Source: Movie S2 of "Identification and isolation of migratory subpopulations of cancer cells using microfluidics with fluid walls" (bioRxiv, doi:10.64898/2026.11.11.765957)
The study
The authors print dumbbell-shaped circuits of culture medium under an immiscible oil (FC40) in Petri dishes. Each has two chambers (1.8 x 1.8 mm) joined by a narrow conduit (1 mm long, 0.2 mm wide). Human PC3 prostate cancer cells are put in one chamber and serum, as chemoattractant, in the other, and the cells are followed for about 3 days.

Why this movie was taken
It is a magnified view of a single dumbbell, to show individual cells in detail. PC3 cells express eGFP (green, marks the cells), overlaid on grey phase contrast. About 500 cells were seeded in the right chamber, coated with FNC attachment mix; after about 3 h, medium with 20% serum was added to the left chamber (standard test condition; not stated separately for this movie). Thin pale lines outline the dumbbell. Images were taken hourly, with the time in hours printed top left (0 h to 45 h in the frames seen); the sequence is sped up and looped three times, so the clock may restart. Scale bar 1 mm.

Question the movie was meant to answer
How do the positions and shapes of individual cells in the dumbbell behave over time?

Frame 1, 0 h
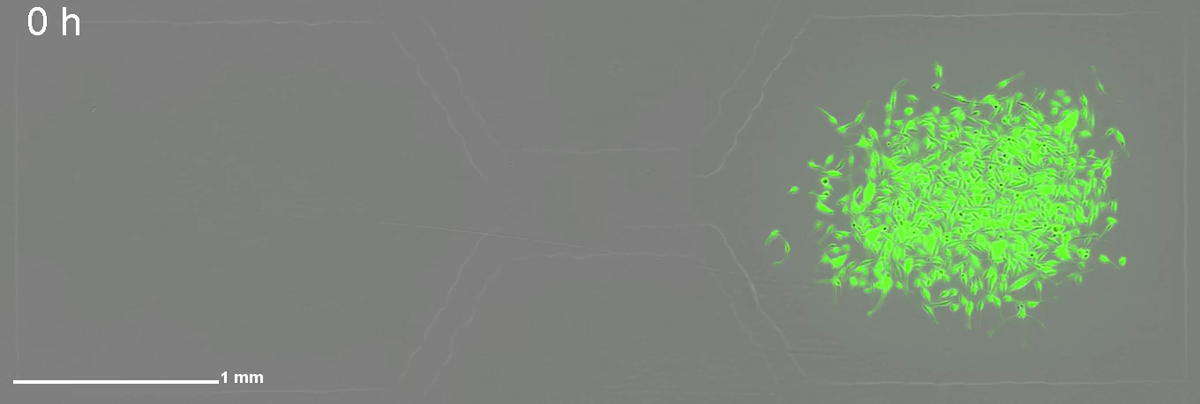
PC3 cells, a motile line derived from a metastatic prostate tumour, sit here at one end of a two-chamber circuit whose walls are a medium-oil interface. FNC, an adhesive mix containing fibronectin and collagen, gives their integrins a foothold. From other work, such cells crawl by pushing out actin-rich protrusions, gripping through new adhesions and retracting the rear with myosin. Serum in the opposite chamber supplies growth factors and lipids such as LPA, which should diffuse through the conduit and form a gradient. If receptors sense it, protrusion should be biased toward the conduit; crowding, random motility and division could also spread the cells, so directionality is what matters.

At this point the cells have attached and spread but have not dispersed. The eGFP-labelled population forms a dense patch in the middle of the seeded chamber, while the conduit and serum chamber hold no visible cells. Many cells are already spindle-shaped, some at the margin with long thin processes, beside rounder cells and a few broad, flat ones, possibly the polyploid giants known in PC3 cultures. Marginal processes point in various directions, so there is no obvious bias toward serum yet, as expected if the gradient is only starting to form.

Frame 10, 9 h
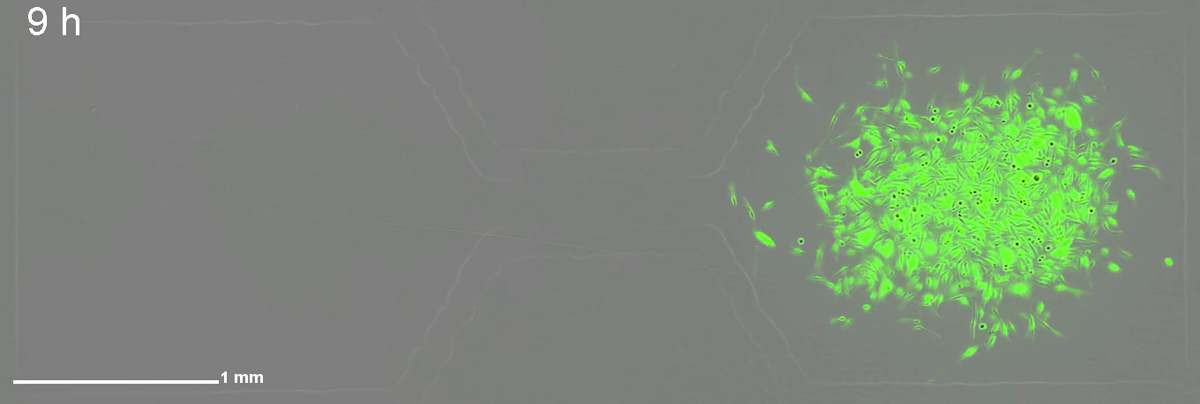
The PC3 cells are loosening at the edge of the patch and crawling onto free coated surface in nearly every direction. The outermost cells have advanced roughly 0.2 mm both toward the conduit and toward the far wall, so random motility and crowding could explain most of the spread. One very large cell stands out: it clears the serum-facing edge by 4-5 h and crawls about 0.2 mm toward the conduit mouth by 9 h, roughly 45 µm/h, changing from oval to elongated. Two small spindle cells, already separate from the patch at 0 h, lie ahead of it; they come within about 0.1 mm of the mouth by 6 h but then make little net progress, and the conduit stays empty. Small serum factors should cross the conduit within an hour or so and proteins over several hours, so the gradient is probably still changing, and so few cells cannot show chemotaxis.

Inside the patch, more cells become round and refractile from about 3 h, many as adjacent pairs by 9 h. At least some are mitoses: below the patch, an isolated cell is round at 6 h, an adjacent pair at 7 h and two spread cells by 8 h. Others may be dying or detaching. Proliferation would add to outward crowding.

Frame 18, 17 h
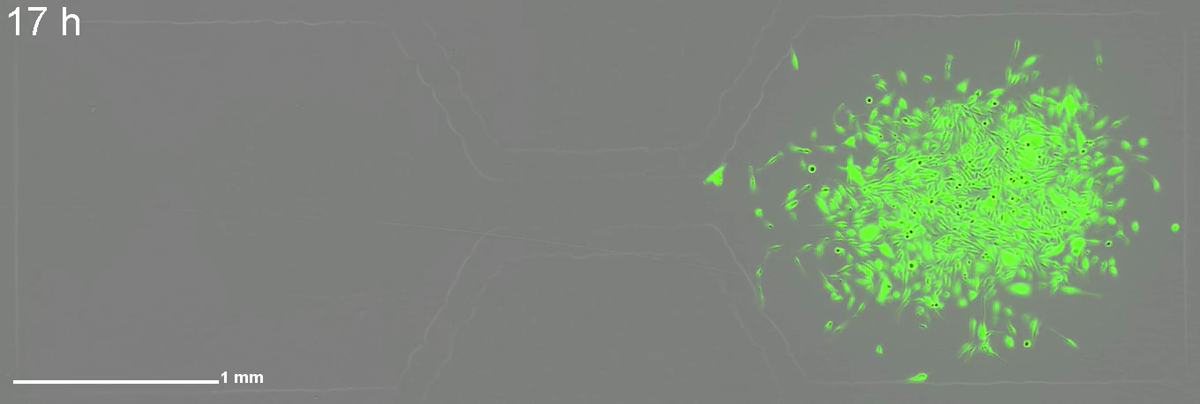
The very large PC3 cell keeps crawling toward the conduit without turning back. It travels about 0.4 mm across the serum-facing fringe, roughly 45-50 µm/h on average, and reaches the conduit mouth, changing from elongated to broadly triangular. This may be chemotaxis up the serum gradient, but one cell cannot exclude persistent random motility. Nearby small cells wander, and one that reached the mouth's edge by 12 h drifts back. The population also keeps spreading toward the other walls, and the conduit remains empty.

Around 12-13 h a small spindle cell meets the large one, and a round body appears on it at 13 h and is gone by 14 h. The small cell is not distinguishable afterward; overlap, engulfment, or rounding and detachment of the small cell could explain this.

Division looks more likely as one source of the round cells: a lone round cell at the serum-facing margin is replaced by an adjacent pair of spreading cells by 10 h, and other round pairs appear later. In the crowded core, spindle cells lie increasingly parallel, probably through mutual contact and packing.

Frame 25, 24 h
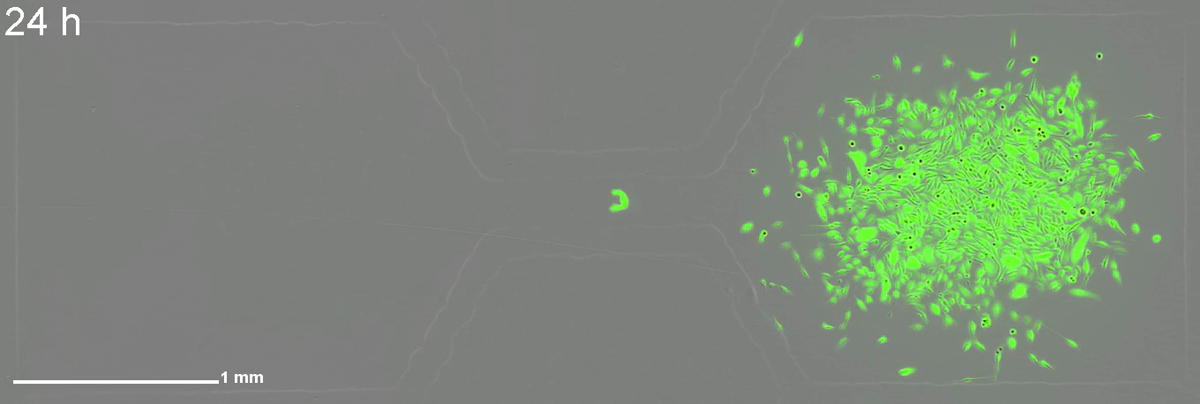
The very large PC3 cell has become the first to enter the conduit. It travels about 0.45-0.5 mm toward serum without reversing, at a steady 65-70 µm/h, somewhat faster than before. Chemotaxis fits better now, because the serum gradient should be steepest along the narrow conduit. One cell still cannot exclude persistent crawling, perhaps helped by the lack of neighbours to collide with.

Its shape changes as it goes, from triangle to rod at 18 h, then a notched block, then a crescent by 22 h that it keeps to 24 h. The open side seems to face serum, with two arms leading. These may be competing protrusions, or the edges of a front lamella too thin to show eGFP.

Size alone does not give this mobility, since a broad cell at the patch's lower margin barely moves. Smaller cells at the serum-facing fringe also make little net progress. In the core, round cells, often paired, keep appearing and disappearing among the spindle cells, consistent with continuing division.

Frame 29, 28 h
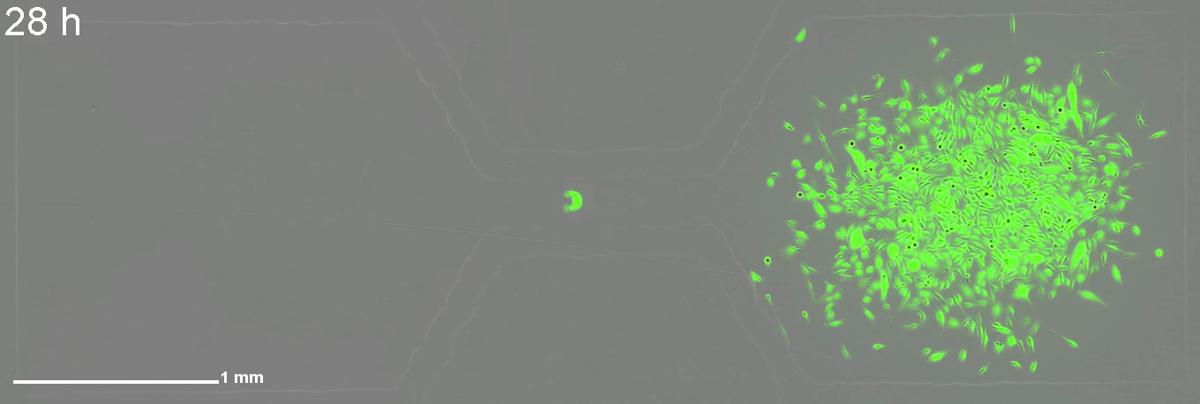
The very large PC3 cell keeps heading toward serum, passing the middle of the conduit by about 26 h. It covers roughly 0.2 mm without reversing, but its speed falls from about 65-70 to nearer 50 µm/h. A weakening gradient, changing adhesion or ordinary speed fluctuation could explain this. The crescent persists with its notch toward serum and becomes more compact, so this is a stable crawling shape, probably with a thin front between the arms.

No other cell follows. One fringe cell reaches the mouth's lower edge by about 25-26 h, then moves along the fluid wall away from the conduit. Contact guidance along the boundary probably outweighs any serum cue there, and this weakens the case for population-wide chemotaxis.

In the crowded core, some round cells and pairs come and go within an hour or two, as expected for mitosis. Others near the patch's upper edge stay round for all 4 h, better fitting arrested, dying or loosely attached cells.

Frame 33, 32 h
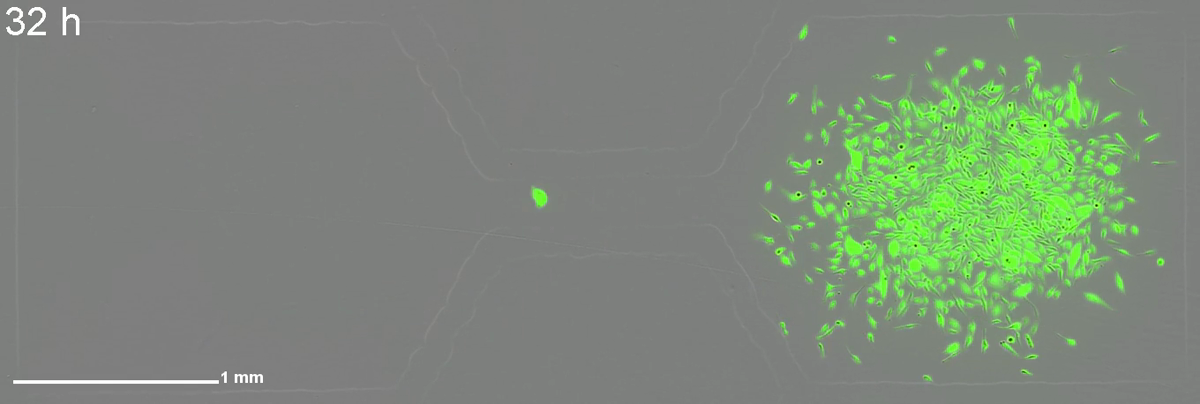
The very large PC3 cell is still crawling toward serum through the conduit, but it is slowing and has just lost its crescent shape. It advances about 0.15 mm without reversing, slowing from roughly 45-50 to 30-40 µm/h. The notch becomes shallow but lasts until 31 h, and by 32 h the cell is a compact, tapered oval. Its two arms may have merged or retracted while it rebuilds its front; early rounding for division is also possible. A flattening serum gradient could explain the slowing, but so could changing adhesion.

No other cell enters the conduit. The cell on the lower fluid wall moves farther away from the mouth, and other margin cells disperse toward the remaining walls, which still fits undirected spreading. The giant cells in the patch hardly move.

Mitosis gains support beside one large cell at the patch edge: a round cell becomes an adjacent round pair at 30 h, and by 31 h two broad, flat cells lie there, probably the respread daughters. It had already been round for about 8 h, so this is a prolonged mitosis, and a persistently round cell is not necessarily dying. A neighbouring round cell stays round throughout and could be arrested, dying or poorly attached.

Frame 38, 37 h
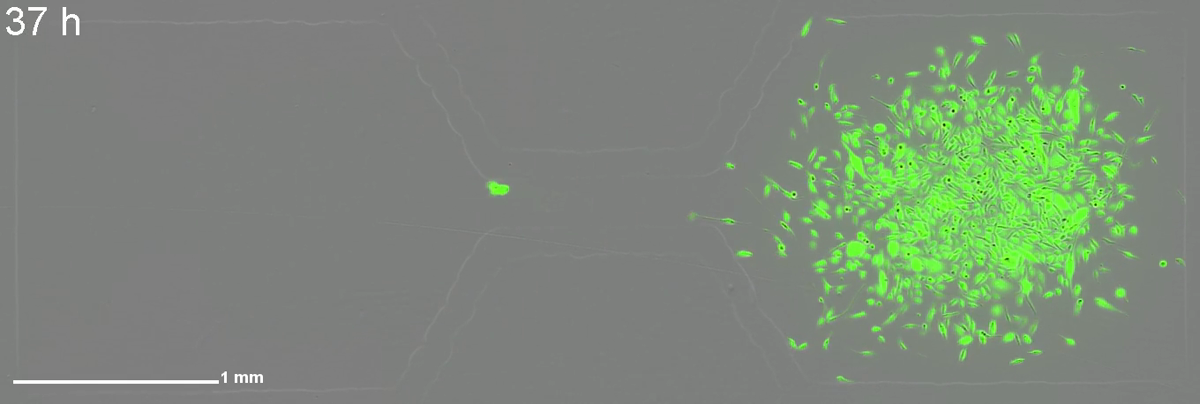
The very large PC3 cell resumes steady crawling, and at least one smaller cell now begins to follow it. The large cell covers about 0.2 mm in 5 h, recovering from about 30 to 45 µm/h, and reaches the serum-side end of the conduit near its upper wall. It elongates into a rod, then becomes lumpy and two-lobed. Its continued advance makes mitotic rounding at 32 h unlikely; rebuilding of its front fits better.

At the near mouth, one small cell is being drawn out by its own front. At 32-34 h it is a single body with a broad, faint fan toward serum; by 35-36 h the fan pulls ahead, and at 37 h a thin process about 0.17 mm long joins the small cell body to an eGFP-bright tip just inside the conduit. Protrusion is probably outrunning movement of the body. Two other cells approach the mouth's corners. The fringe has advanced further toward serum than away from it, which modestly strengthens the case for chemotaxis, although crowding and random motility remain possible.

More round cells appear in the patch, consistent with division, but a cluster beside a giant cell stays round throughout, better fitting arrest, death or poor attachment.

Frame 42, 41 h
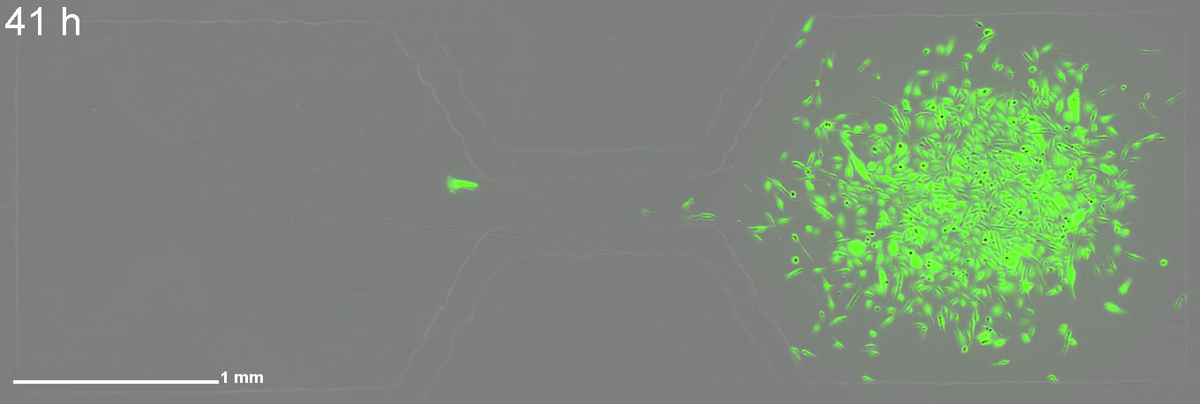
The very large PC3 cell has crawled out of the conduit into the start of the serum chamber, while smaller cells are now clearly entering behind it. The large cell covers about 0.18 mm, still roughly 45 µm/h. Its lumpy form resolves into a rod and then a wedge, broad toward serum and tapering behind, as expected of a single dominant lamella pulling a contracting rear.

In the near part of the conduit, the stretched small cell appears to tear. Its dim tip advances about 0.2 mm by 39 h, to roughly 0.3 mm ahead of the body, while the joining process thins and then can no longer be followed. The tip stops, and the body shortens its remaining process and keeps crawling. The tip is probably a cytoplasmic fragment, since it came from one cell and shows no distinct body of its own, but no nuclear label excludes a tiny cell. A second cell leaves the mouth's upper corner and travels steadily inward. These entries strengthen the case for chemotaxis, but a cell by the lower corner moves back, and crowding still contributes.

The giant cells in the patch barely move. A fresh round pair at the serum-facing margin by 41 h suggests division, while round cells beside one giant persist.

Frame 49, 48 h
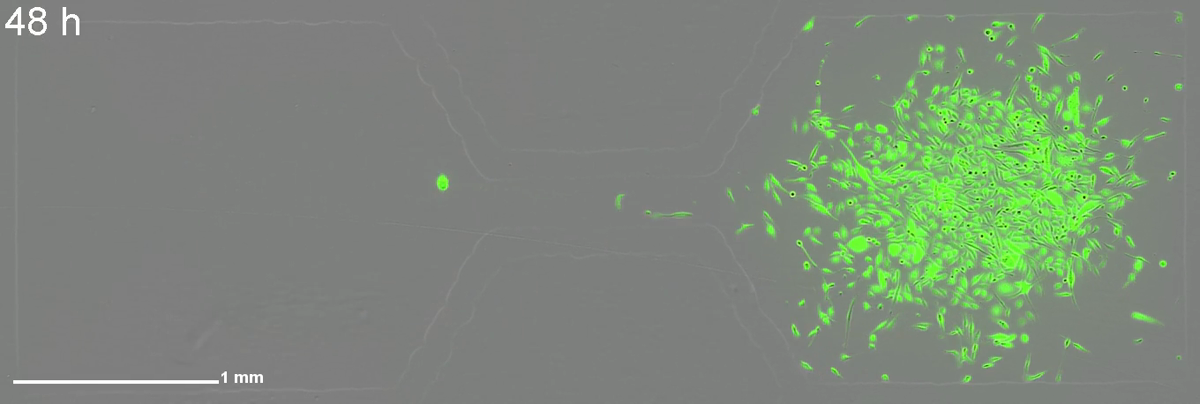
The very large PC3 cell stops migrating after entering the serum chamber. It advances about 0.1 mm by 44 h, slowing to about 20 µm/h, first as a wedge, then as a bent rod. At 45 h it has drawn into a compact oval, its footprint smaller by more than a third, and it barely moves through 48 h. It has probably lost its front lamella and rear tail. The serum gradient should be shallow here, removing directional cues, and the surface may be less adhesive, but rounding also fits mitosis or early death. No daughters appear, and its eGFP is retained, so it has not obviously lysed.

In the conduit, the cell from the mouth's upper corner overtakes the stalled, dim tip. It meets the tip at 43 h, lies beside it as a separate, brighter body at 44 h, then moves roughly 0.13 mm toward serum and curves. The tip stays where it stopped and rounds into a small ball by 47 h, as a fragment that has lost traction would. The cell that shed it also advances, stretching to about 0.2 mm with a thin trailing process.

Margin cells keep dispersing in all directions, so directed entry remains a minority behaviour.

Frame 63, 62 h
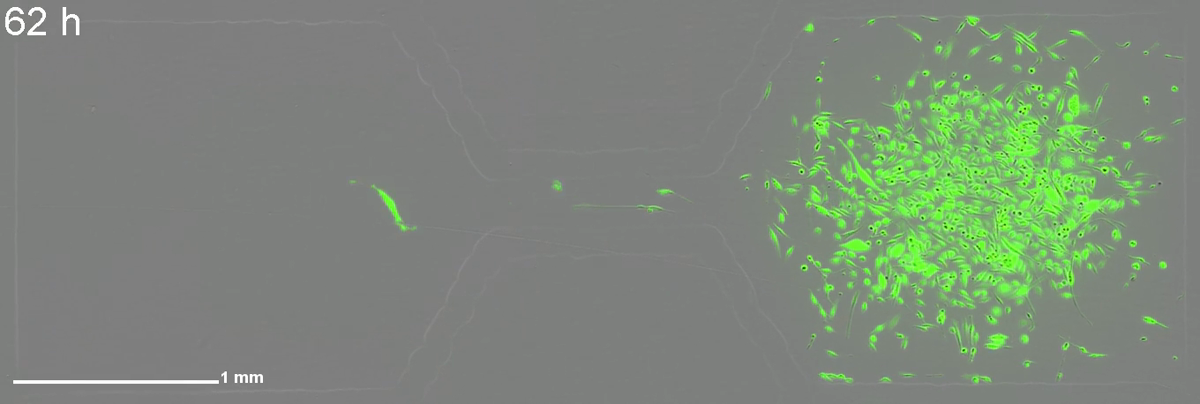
The very large PC3 cell recovers from its rounded pause and spreads again as one cell, so completed division or death by 48 h is ruled out. It stays compact to 50 h, pushes out protrusions by 53 h, forms a crescent by 55-57 h, then stretches obliquely to about 0.3 mm by 62 h. Its footprint more than doubles. Between 59 and 62 h the tip of its serum-facing arm thins to a thread and separates as a small bright fragment. Its body advances only about 0.25 mm in 14 h, well below its speed in the conduit. A shallow serum gradient or weaker adhesion probably limits its polarity.

In the conduit, the cell from the upper corner, now the leader, gains roughly 0.35 mm by 60 h, then rounds up and slips back slightly. The follower's body stalls from about 53 h beside the round fragment it shed earlier, while it extends a thin process toward serum, reaching about 0.45 mm overall; protrusion is again outrunning the body. Another cell enters from the lower mouth and crawls about 0.3 mm inward, adding to the case for chemotaxis.

Most cells remain in the patch or spread to other walls. Round cells accumulate in the core, from division, death or both.

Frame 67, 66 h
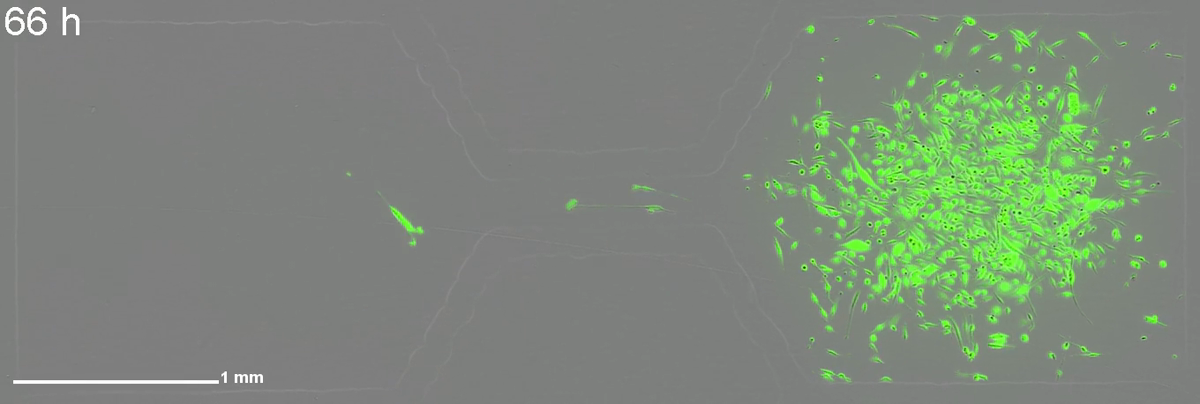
The very large PC3 cell has reversed: its body shifts about 0.1 mm obliquely back toward the conduit by 66 h. The serum-facing end narrows to a thin fibre, while lobes spread at the opposite end, so front and rear have probably swapped. The eGFP-bright fragment that came off its serum-facing arm stays behind, so the cell appears to have lost part of its old front, and does not merely pull it back. Reversal fits a serum gradient too shallow to hold polarity, although random turning would look the same.

In the conduit, the small leader also turns back. It moves slightly toward serum at 63 h, then retreats about 0.15 mm and ends beside the tip of the follower's long process. Contact may be involved, but overlap is possible. The follower's body stays put, while the latest entrant advances about 0.1 mm, trailing a thin tail, and passes it.

Directed migration is therefore neither shared nor permanent. In the patch, giants hardly move and many round cells persist; their fate remains unclear.

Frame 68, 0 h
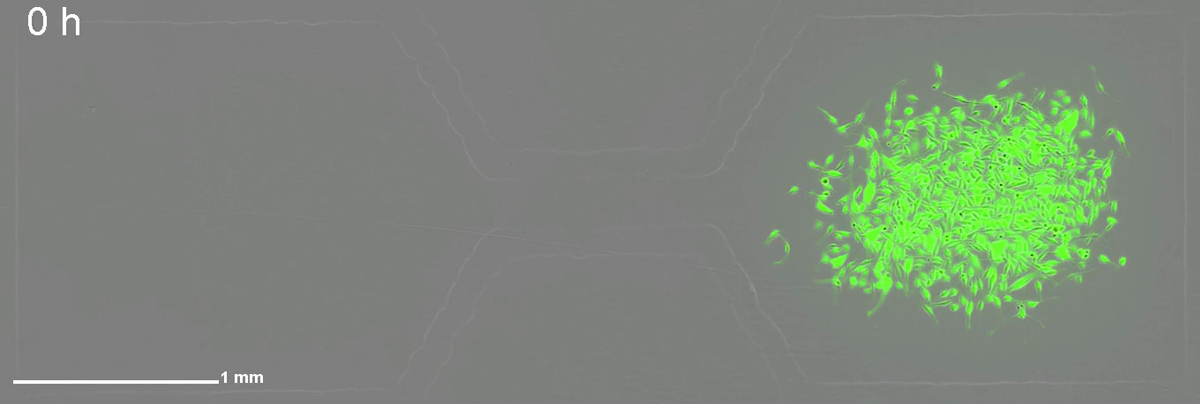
The PC3 cells have not moved back: the clock has restarted at 0 h, so this is the seeded population again, and the useful comparison is start against end. At the start the cells form one crowded, well-spread patch, with none in the conduit or serum chamber. By 66 h they have dispersed roughly 0.2-0.3 mm to reach the other walls, yet only four clearly visible cells lie beyond the conduit mouth: the very large cell and three in the conduit. Undirected spreading therefore dominates, while a minority makes long excursions toward serum, suggestive of chemotaxis but not proof without a serum-free control.

The core also changes. Closely packed, flattened cells at 0 h give way to a looser mixture with gaps and many more round, dark-centred cells. Emigration probably thins the core, but cell shrinkage, detachment or death may contribute, so the late round cells cannot all be counted as mitoses.

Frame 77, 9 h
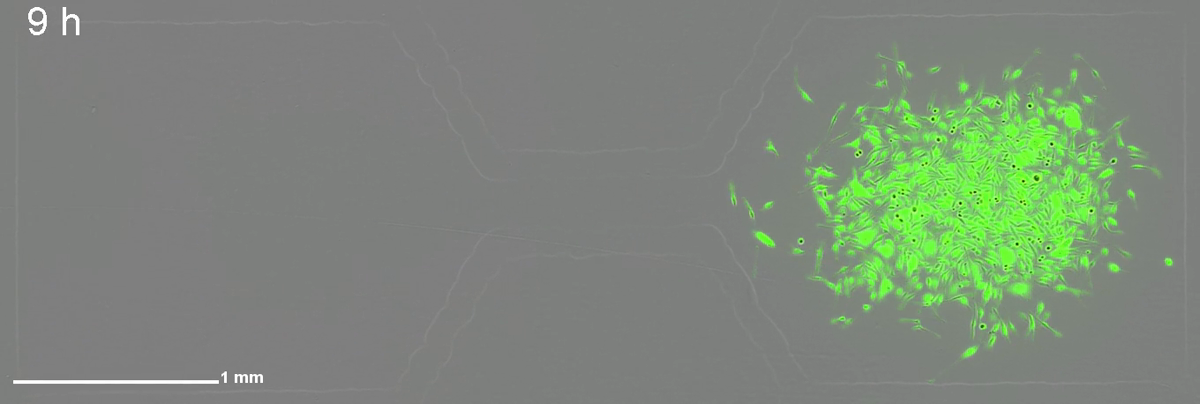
The replay from 0 to 9 h clarifies what sets the pioneer apart at the start. The very large PC3 cell is clear of the patch's serum-facing edge by 5 h and moves toward serum through 9 h at roughly 40-45 µm/h, probably before the gradient had settled. That makes intrinsic persistence, or escape from crowded neighbours, as plausible a trigger as chemotaxis. On the opposite side, a small cell travels about 0.2 mm away from serum, so sustained movement alone does not show serum sensing.

The crawling cells also leave pieces of themselves behind. A spindle cell near the mouth draws out a long rear process that is left as a thin eGFP-positive thread by about 10 h, and a cell below the patch sends a process to the lower wall by 6 h, then leaves a speck there as it shortens. In other migrating cells, retraction fibres break and leave material on the substrate [PMC5674152]; firm grip on the FNC coat could do the same here.

Mitosis is quick where it can be followed: the cell below the patch goes from round to two spread daughters in two hours. A similar pair forms near the serum-facing edge. Round cells become common from 5-6 h, perhaps as attached cells resume cycling.

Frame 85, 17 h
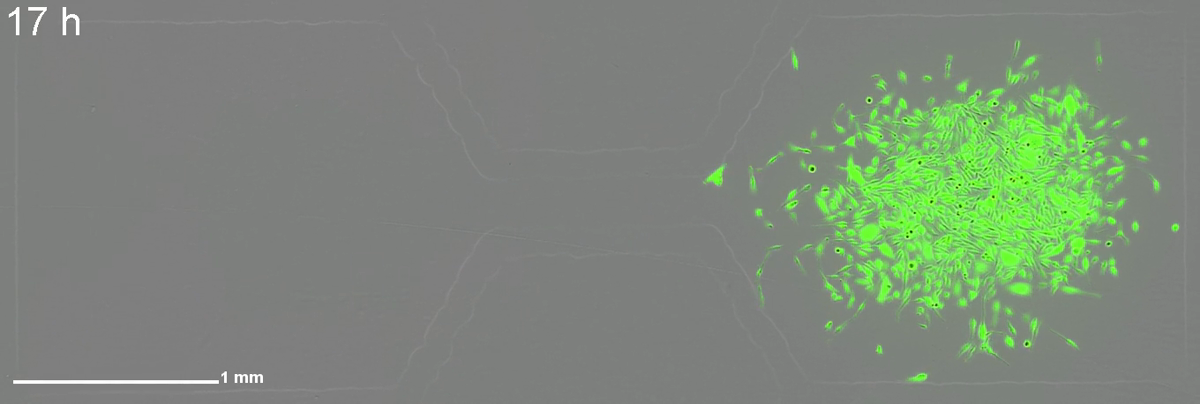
The replay resolves two events at the serum-facing fringe. The very large PC3 cell speeds up on its way to the conduit mouth, from roughly 35 µm/h until 12 h to 55-60 µm/h for most of the rest. The faster phase follows its encounter with the small spindle cell, and the round body on it at 13 h is gone by 14 h without a separate spindle cell reappearing beside it. A steepening serum gradient, or escape from neighbours, could also explain the acceleration.

A round pair appears at 14 h near the lower fluid wall, on the thin thread left by the spindle cell's rear process, and elongated cells, probably daughters, occupy that spot by 16-17 h. No rounding cell is there at 13 h, so the pair has probably arrived from elsewhere. The round body that left the giant in the same hour, about 0.3 mm away, is a candidate, since mitotic cells grip weakly and can drift; engulfment or overlap remain possible, and hourly images cannot decide. Another fringe pair at 12 h, formed from a cell rounding at 11 h, gives way to spreading cells at 13 h.

Below the patch, a cell crawls about 0.25 mm obliquely to the lower wall, so persistent travel is not unique to the pioneer.

